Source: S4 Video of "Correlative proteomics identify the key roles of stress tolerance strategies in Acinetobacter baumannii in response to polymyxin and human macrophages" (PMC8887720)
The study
The authors measure protein changes in the multidrug-resistant bacterium A. baumannii AB5075 and in human macrophages, with or without the antibiotic polymyxin B, then test transposon mutants of selected bacterial genes.

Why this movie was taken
It is one of six movies comparing wild type and a spoT transposon mutant at 0, 0.25 or 0.5 mg/L polymyxin B. This one is the spoT mutant at 0.25 mg/L (1×MIC). spoT encodes an enzyme that makes and breaks down the stress signal (p)ppGpp. Bacteria are alone, without macrophages, in RPMI medium with serum in a channel slide at 37°C. Single panel, 20× objective, inverted microscope; no fluorescent marker is mentioned and the image is greyscale. One image every 10 min for 24 h, played at 7 frames per second; no clock or scale bar is visible. Baseline (0 h) images were taken using untreated controls, so it is unsure whether the first frame shows the same field as later ones.

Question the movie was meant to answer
How do the number and size of spoT mutant cells change, if at all, over 24 h with this dose of polymyxin B?

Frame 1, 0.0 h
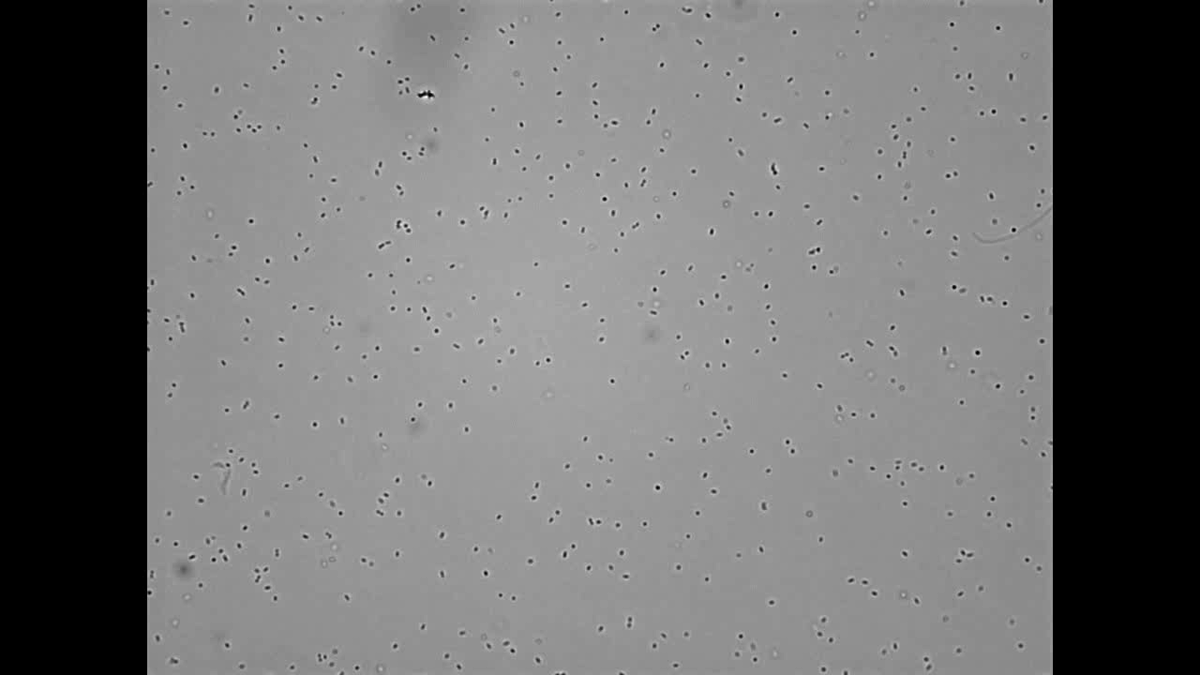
The system is a population of *Acinetobacter baumannii*, a Gram-negative coccobacillus without flagella that elongates and then divides across its middle. Its outer membrane carries lipid A-bearing lipooligosaccharide, whose negative charges are bridged by magnesium and calcium. Polymyxin B binds lipid A, displaces those ions and opens the envelope, and at sufficient dose it permeabilises the inner membrane too. In these mutants a transposon disrupts spoT. In this species SpoT only breaks down (p)ppGpp, the alarmone that slows ribosome production and growth under stress, while RelA makes it (PMC9974481). Losing SpoT should therefore leave (p)ppGpp too high, although another group could not obtain a spoT deletion (PMC12742793), so the insertion may leave some function. The experiment asks whether such cells still grow, divide and hold their size at 1×MIC.

At baseline the population is sparse and largely dispersed, with roughly 550 short, compact cells. Many are single and others lie end to end in pairs, probably recent or unfinished divisions, though chance contact is possible. Only one conspicuous dense clump is present. A smooth, curved thread many cell lengths long lies at the edge of the field, and shorter, fainter thread-like pieces lie elsewhere; they could be serum fibres or filamentous cells. Most cells are dark and sharply outlined, suggesting intact bodies, but this contrast does not prove viability. Because baseline images came from untreated controls, this shows the starting condition and not a response to polymyxin.

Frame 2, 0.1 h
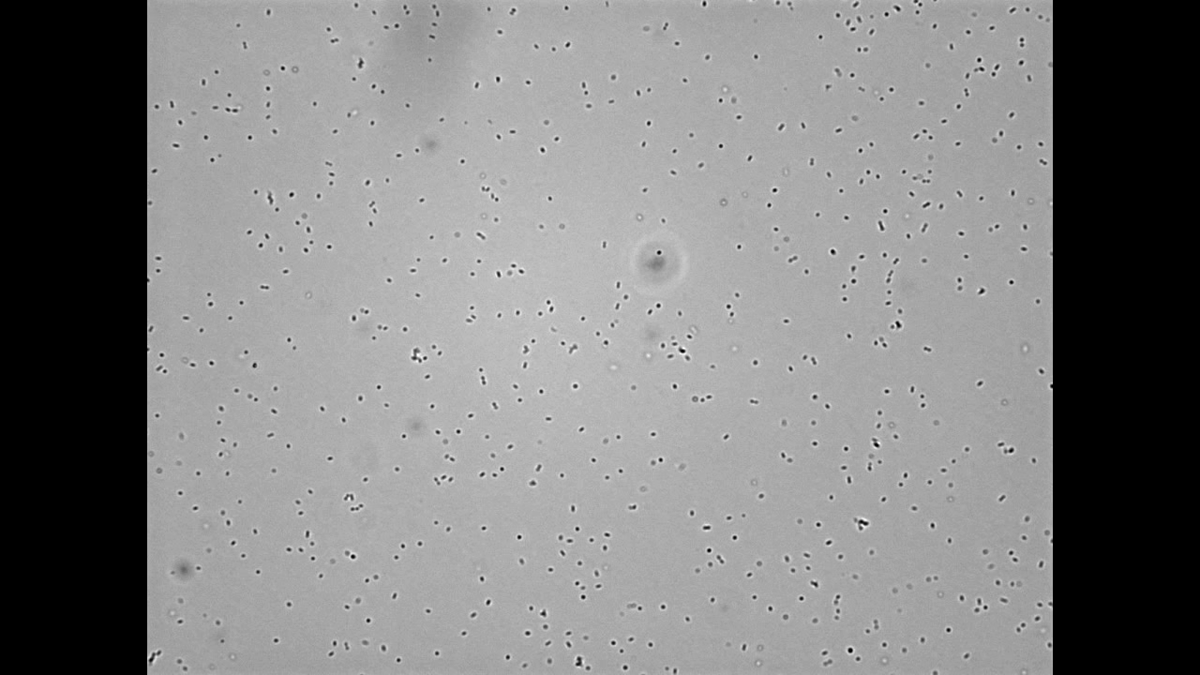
These cells are probably the first polymyxin-treated bacteria in the movie, and they still look like the baseline population: short, dark coccobacilli, mostly single or in end-to-end pairs, with a few small clusters. None of the cells match in position between the two frames, but this does not show that baseline came from another field. Loose bacteria of this size should wander tens of micrometres in ten minutes even without swimming. About a quarter more cells are in view, and the untreated mutant's movie shows a similar step, so this is probably settling or sampling and neither division nor a drug effect.

In other work, polymyxin reaches lipid A within minutes, so the outer membrane may already be disturbed here. Such damage need not change cell shape or contrast, and I see no widespread swelling, filamentation or loss of cell bodies. The scattered pale cells were also present at baseline and are probably out of focus rather than lysed. Growth and cell size in the treated mutant are best judged from this frame onward.

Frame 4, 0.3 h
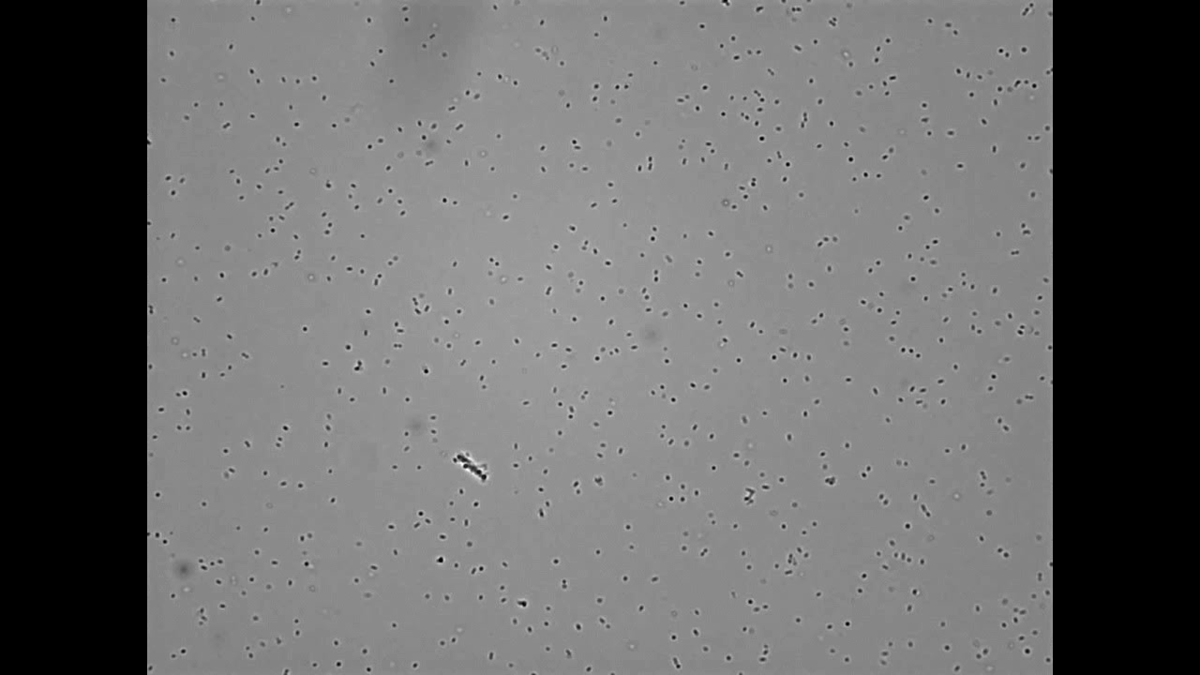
The mutant population shows no clear growth or killing over this interval. Several hundred short, dark coccobacilli remain, singly or in end-to-end pairs, at about the same density and cell size as before. I see no broad swelling, filamentation or loss of cell bodies. Ten minutes is probably too short for much net division, so this cannot separate a polymyxin effect from ordinary lag, or from slow growth caused by disturbed (p)ppGpp control.

Individual bacteria again cannot be matched between frames, as expected of unattached cells that jostle and drift in liquid. The dense, elongated, bright-rimmed body now present therefore probably drifted in. If it is an aggregate, its many cells could not have arisen by division in ten minutes; a fibre or fragment coated with bacteria would look similar. Until cells hold their positions, population density and cell size are safer measures than lineages.

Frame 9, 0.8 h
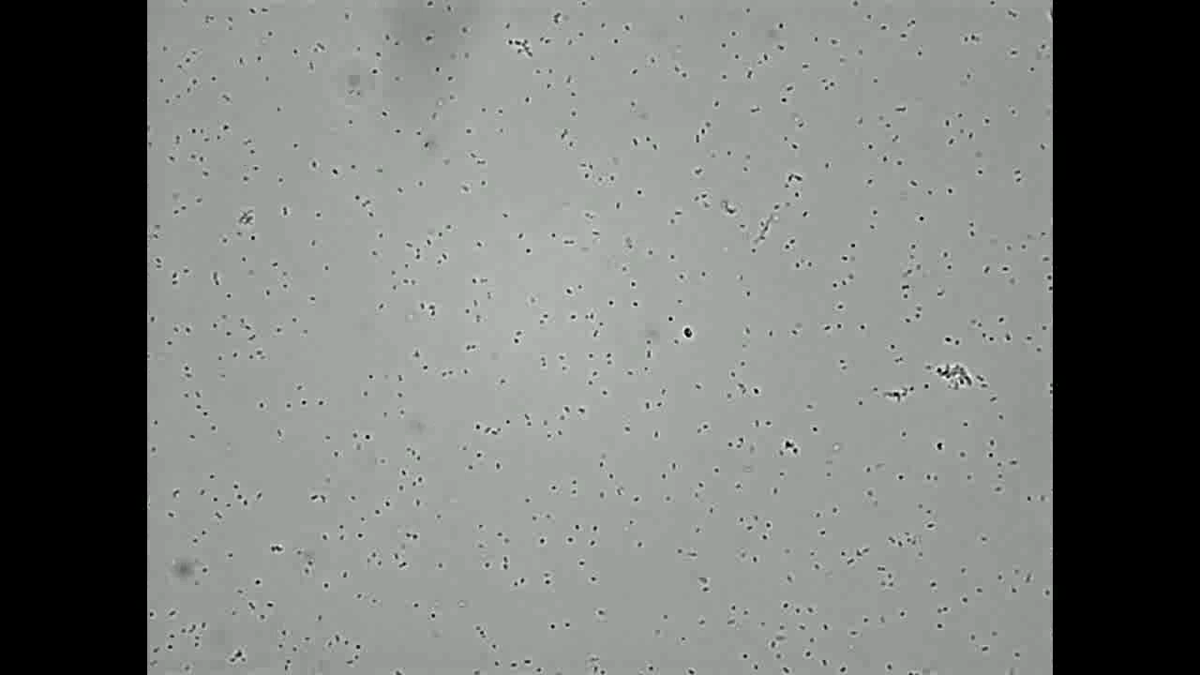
The spoT mutant population is still neither clearly growing nor clearly dying. Several hundred short, dark coccobacilli remain, many still in end-to-end pairs, with no widespread swelling or loss of cell bodies. Cell number is about 1.2 times that at 0.1 h, within its fluctuations, while the untreated mutant in its own movie rises about 1.6-fold over the same time. Growth is therefore probably already slowed by polymyxin, with the mutant's (p)ppGpp imbalance perhaps contributing.

Some cells now sit in loose aggregates, the largest of about fifteen cells. These did not visibly build up here: loose cells are replaced from one ten-minute image to the next, so the clumps probably drifted in. A curved, bright-rimmed body far larger than a bacterium also came into view at about 0.5 h and was gone again; it is probably a fibre bundle or debris carrying bacteria. Adhesion between cells, serum proteins or debris could hold the clumps together, and polymyxin need not be involved. Cell length is unchanged, so I see no shrinkage.

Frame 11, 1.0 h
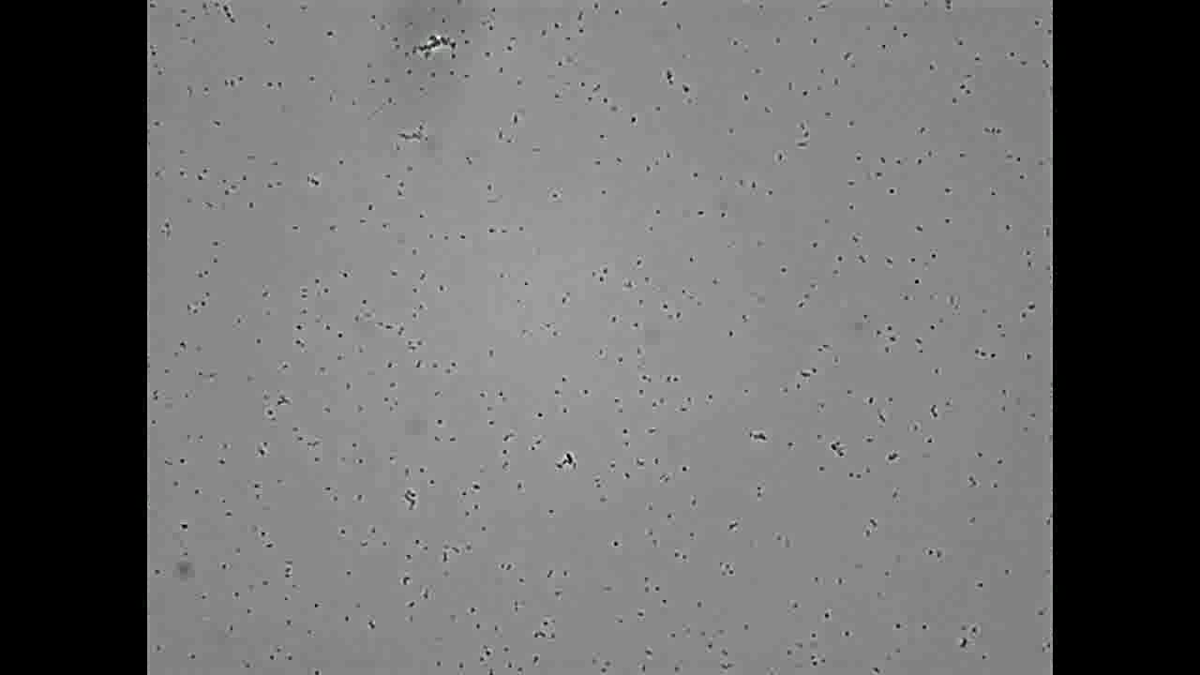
The spoT mutant population still shows neither clear expansion nor clear killing. Several hundred short coccobacilli persist at about the density of the first treated frame, without filaments or widespread swelling. Ordinary lag does not explain this: the untreated mutant in its own movie nearly doubles between 0.1 and 1.0 h in the same medium. Polymyxin is therefore probably holding growth back already, or killing cells as fast as they divide. In other work polymyxin B raises (p)ppGpp in this species within 10–30 min (PMC12742793), and cells short of the enzyme that breaks it down might brake harder, but nothing here reports (p)ppGpp.

Many cells look fainter, but their apparent length is unchanged, so I do not read this as shrinkage. The bacteria and their clumps are again all replaced between real images, as expected of unattached cells carried in liquid. Small clumps recur, so some cells do adhere to one another, but their differing abundance cannot be read as aggregation over time.

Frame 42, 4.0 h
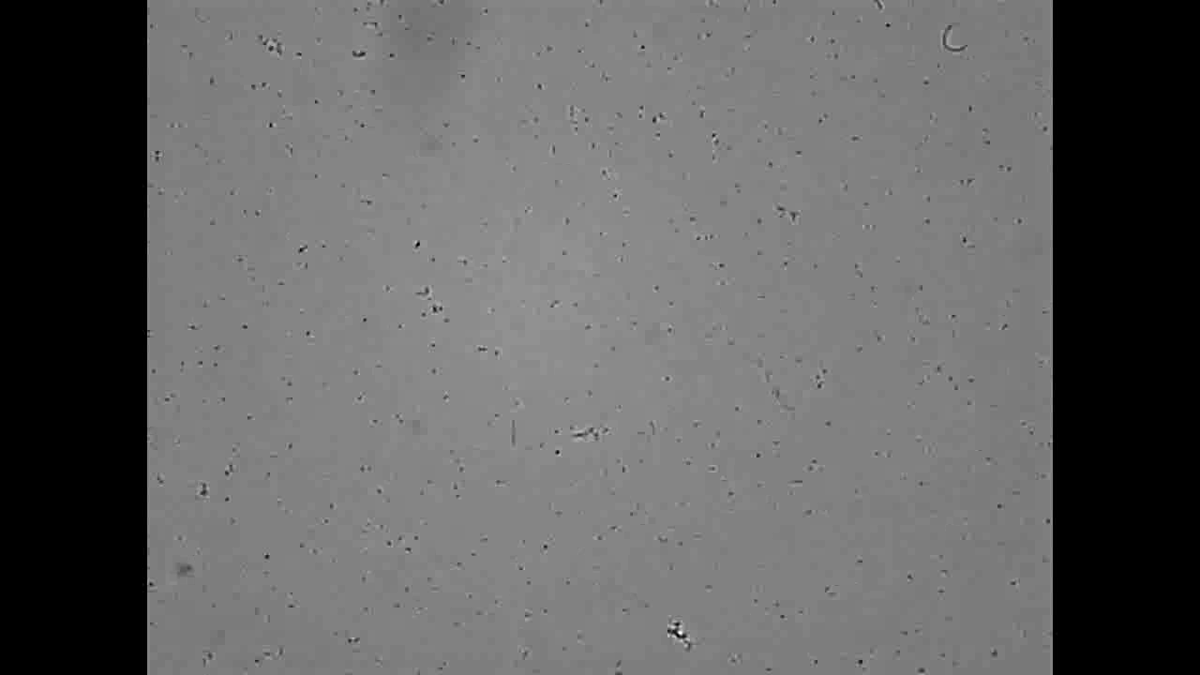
The spoT mutant population is still failing to expand. The untreated mutant increases about tenfold within roughly 3 h in its own movie, yet here the short coccobacilli are no denser and look somewhat sparser and fainter than at 1 h. Polymyxin is therefore needed for the standstill, either by arresting growth or by killing cells as fast as they divide, and disturbed (p)ppGpp control could add to the arrest. I would not call this progressive lysis: the apparent density fell much further at about 3 h and partly recovered by 3.5 h, so focus and compression affect it.

A few long, thin forms now stand out, including a straight rod and a C-shaped thread roughly ten cell lengths long. Similar threads passed through from about 1.4 to 2.2 h, so some may be filaments, cells that elongate while septation fails. They could also be fibres from serum or debris: a smooth thread was already present at baseline, and no cell was followed as it lengthened. Most bacteria remain short.

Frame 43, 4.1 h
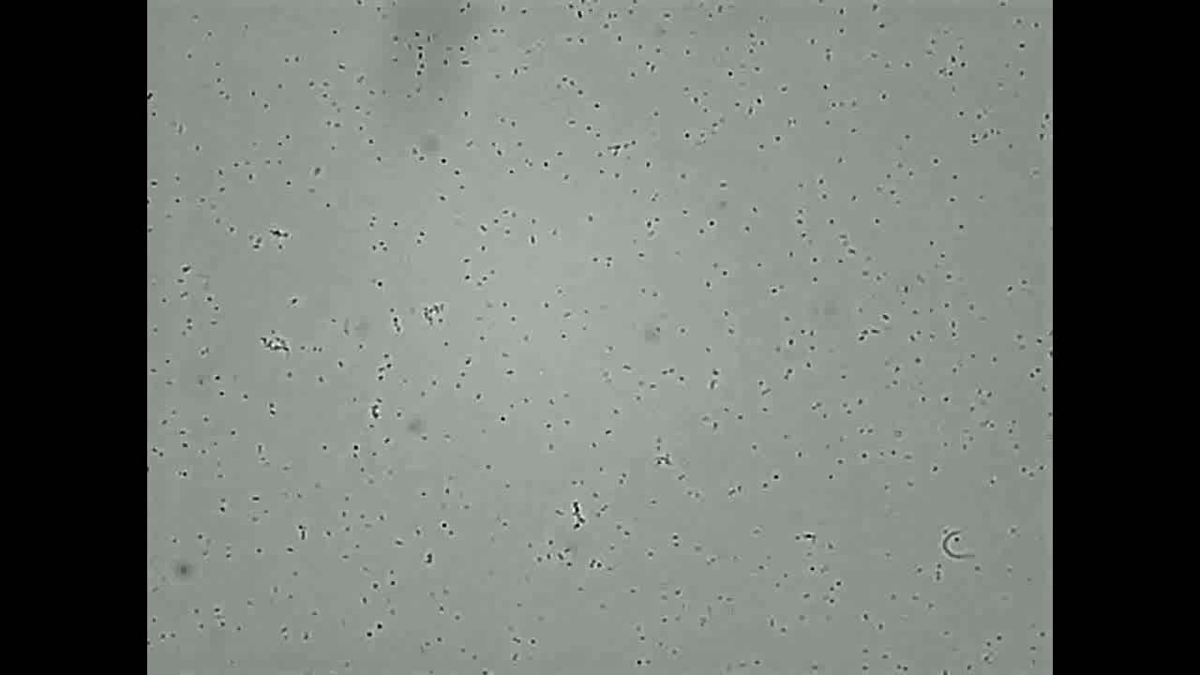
The spoT mutant population still persists without clear expansion or progressive lysis. Several hundred short coccobacilli now look darker, sharper and more numerous than at 4.0 h, but ten minutes is too short for that much division, and focus and illumination changed too. The sparser, fainter look I described at 4.0 h was therefore probably due to field and focus, not cell loss. Density is close to that of the first hour, so growth is still held back, or death is balancing division; intact outlines cannot show which cells are viable.

Most cells remain short singles or pairs, with some clumps of about ten or more, so septation has not failed broadly. The C-shaped thread reappears with nearly the same curve and length but in a new place, while its bacterial neighbours do not match. If it is the same object, it has probably drifted relative to them. Its unchanged form leans toward a stiff fibre, though a non-growing filament remains possible.

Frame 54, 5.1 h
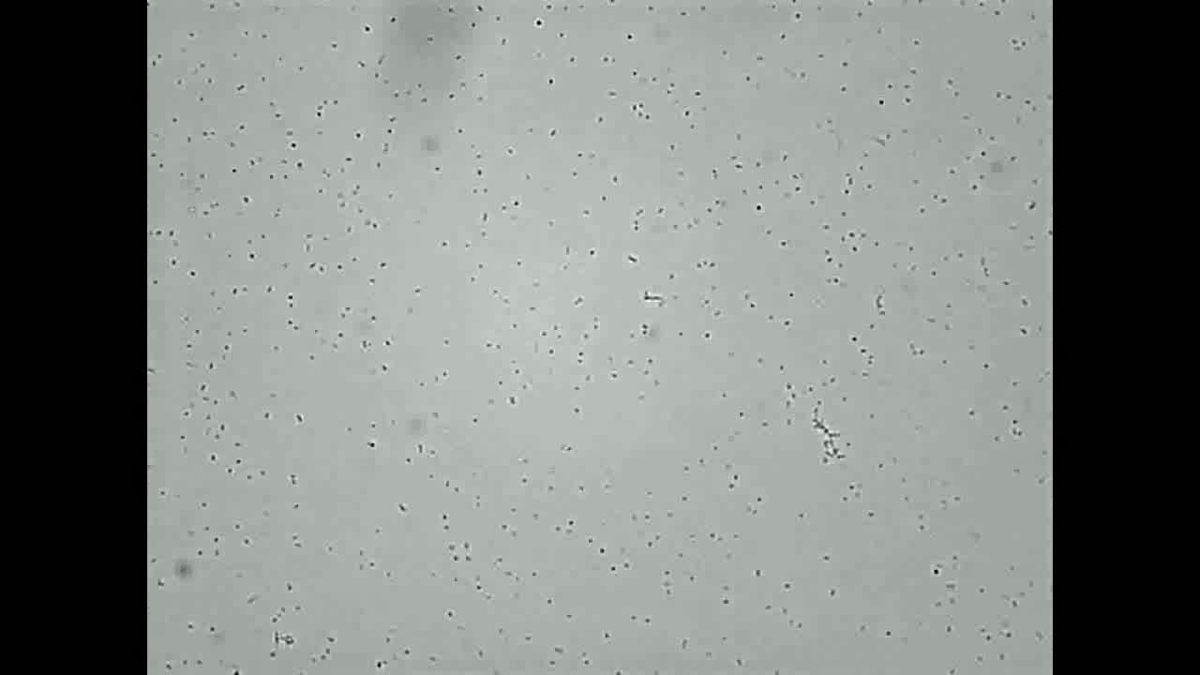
The spoT mutant population remains held near its starting density, with no net expansion or visible cell loss over this hour. Even slow growth, at one doubling per hour, should have made these fields clearly more crowded, yet they hold similar or slightly fewer short coccobacilli, a difference within the variation between fields. A dose at MIC is expected to prevent net growth, although serum binding can lower free polymyxin. Polymyxin-killed cells can also keep their outlines, so arrested and dead bacteria may look alike here.

Some bacteria form an irregular, branching aggregate of about twenty cells. End-to-end contacts could reflect daughters that failed to separate, but the side branches point to adhesion as well; its assembly was not seen.

Thread-like forms recurred during the hour as a C, a shallow arc and a nearly straight strand. This weakens my stiff-fibre reading: they are either several objects or something flexible, and filamentous cells remain possible but unproven.

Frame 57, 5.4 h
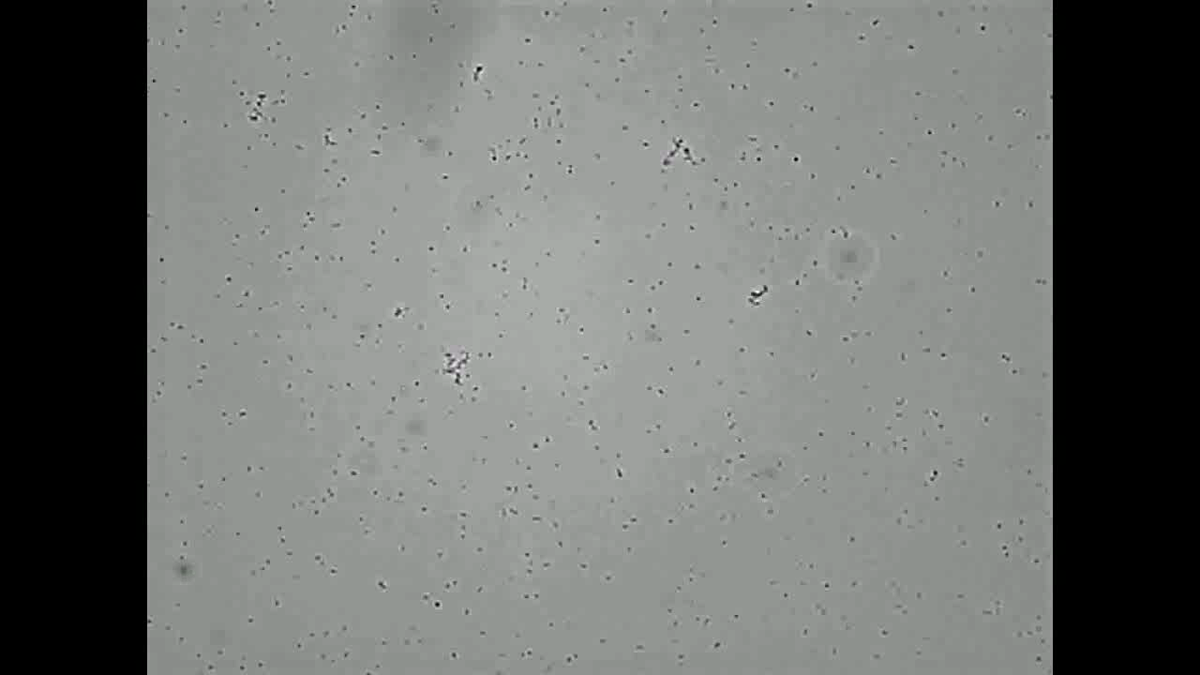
The spoT mutant population remains held near its starting density, still mostly as short single cells and pairs. I see no net growth, widespread swelling or clear loss of cell bodies. Long-lasting arrest fits polymyxin at MIC, with disturbed (p)ppGpp control perhaps contributing, but balanced death and division would look the same.

About five aggregates are now in view, but the cells probably did not gather within ten minutes. A loose, branching clump, a compact one and a small cluster keep nearly the same arrangement and forms while travelling the same way across the view, some fifty cell lengths or more in ten minutes. They cover somewhat different distances, so fluid is carrying them unevenly and the field itself has not simply shifted. The same drift, with the jostling expected of loose cells, probably explains why single bacteria never match between images. Cell-cell adhesion outlasts this movement. No thread-like form is clear here, so filamentation gains no support.

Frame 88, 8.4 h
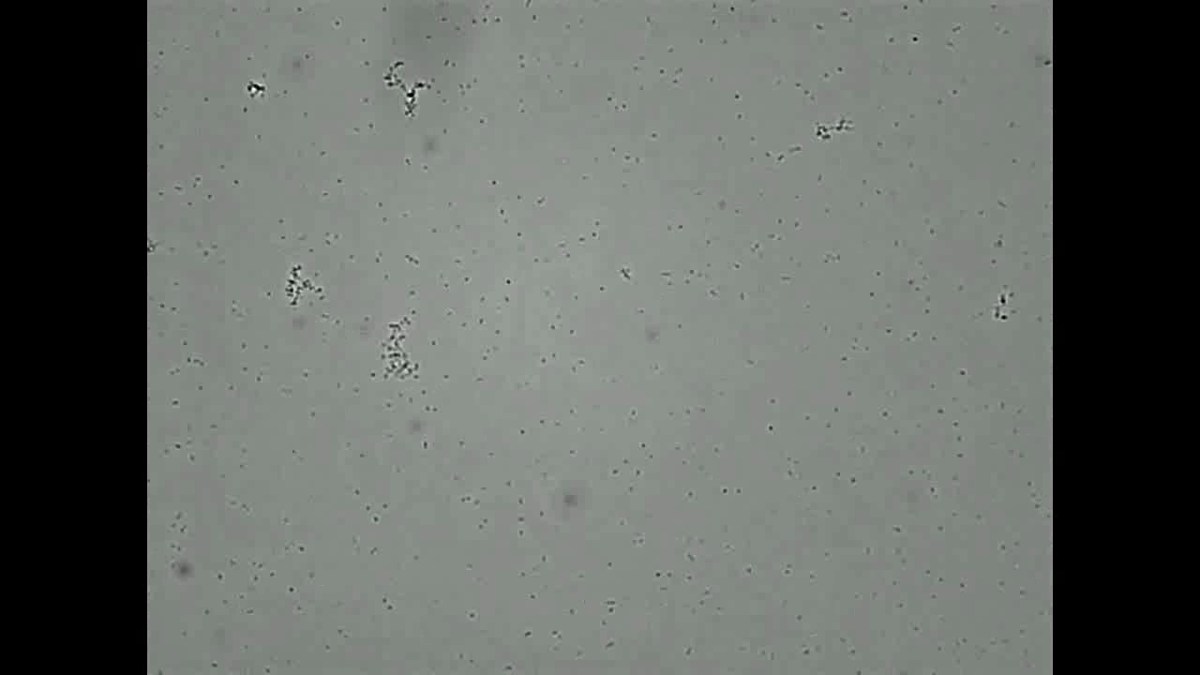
The attached cells now give the best evidence that the spoT mutant is not multiplying. An A-shaped aggregate drifted in, stopped at about 7 h and has since stayed in one place and kept nearly the same outline, with no obvious gain in cells. At one doubling per hour it should have more than doubled. Polymyxin at MIC probably holds these cells arrested, or has killed them without breaking the envelope. Disturbed (p)ppGpp control may contribute, but this movie cannot separate the two.

That aggregate is probably stuck to the channel surface. A larger clump travelled past it over the last hour, and another moved the same way more slowly, so slow flow or settling is carrying loose cells and clumps. The six or so clumps now in view partly reflect this arrival, although more adhesion is possible.

Single cells remain short and no denser. A beaded, curved strand near 7 h looks more like a chain of cells than a filament. A bright round body trailing smooth threads also passed through at about 7.3–7.5 h; whether it is bacterial or debris is unclear.

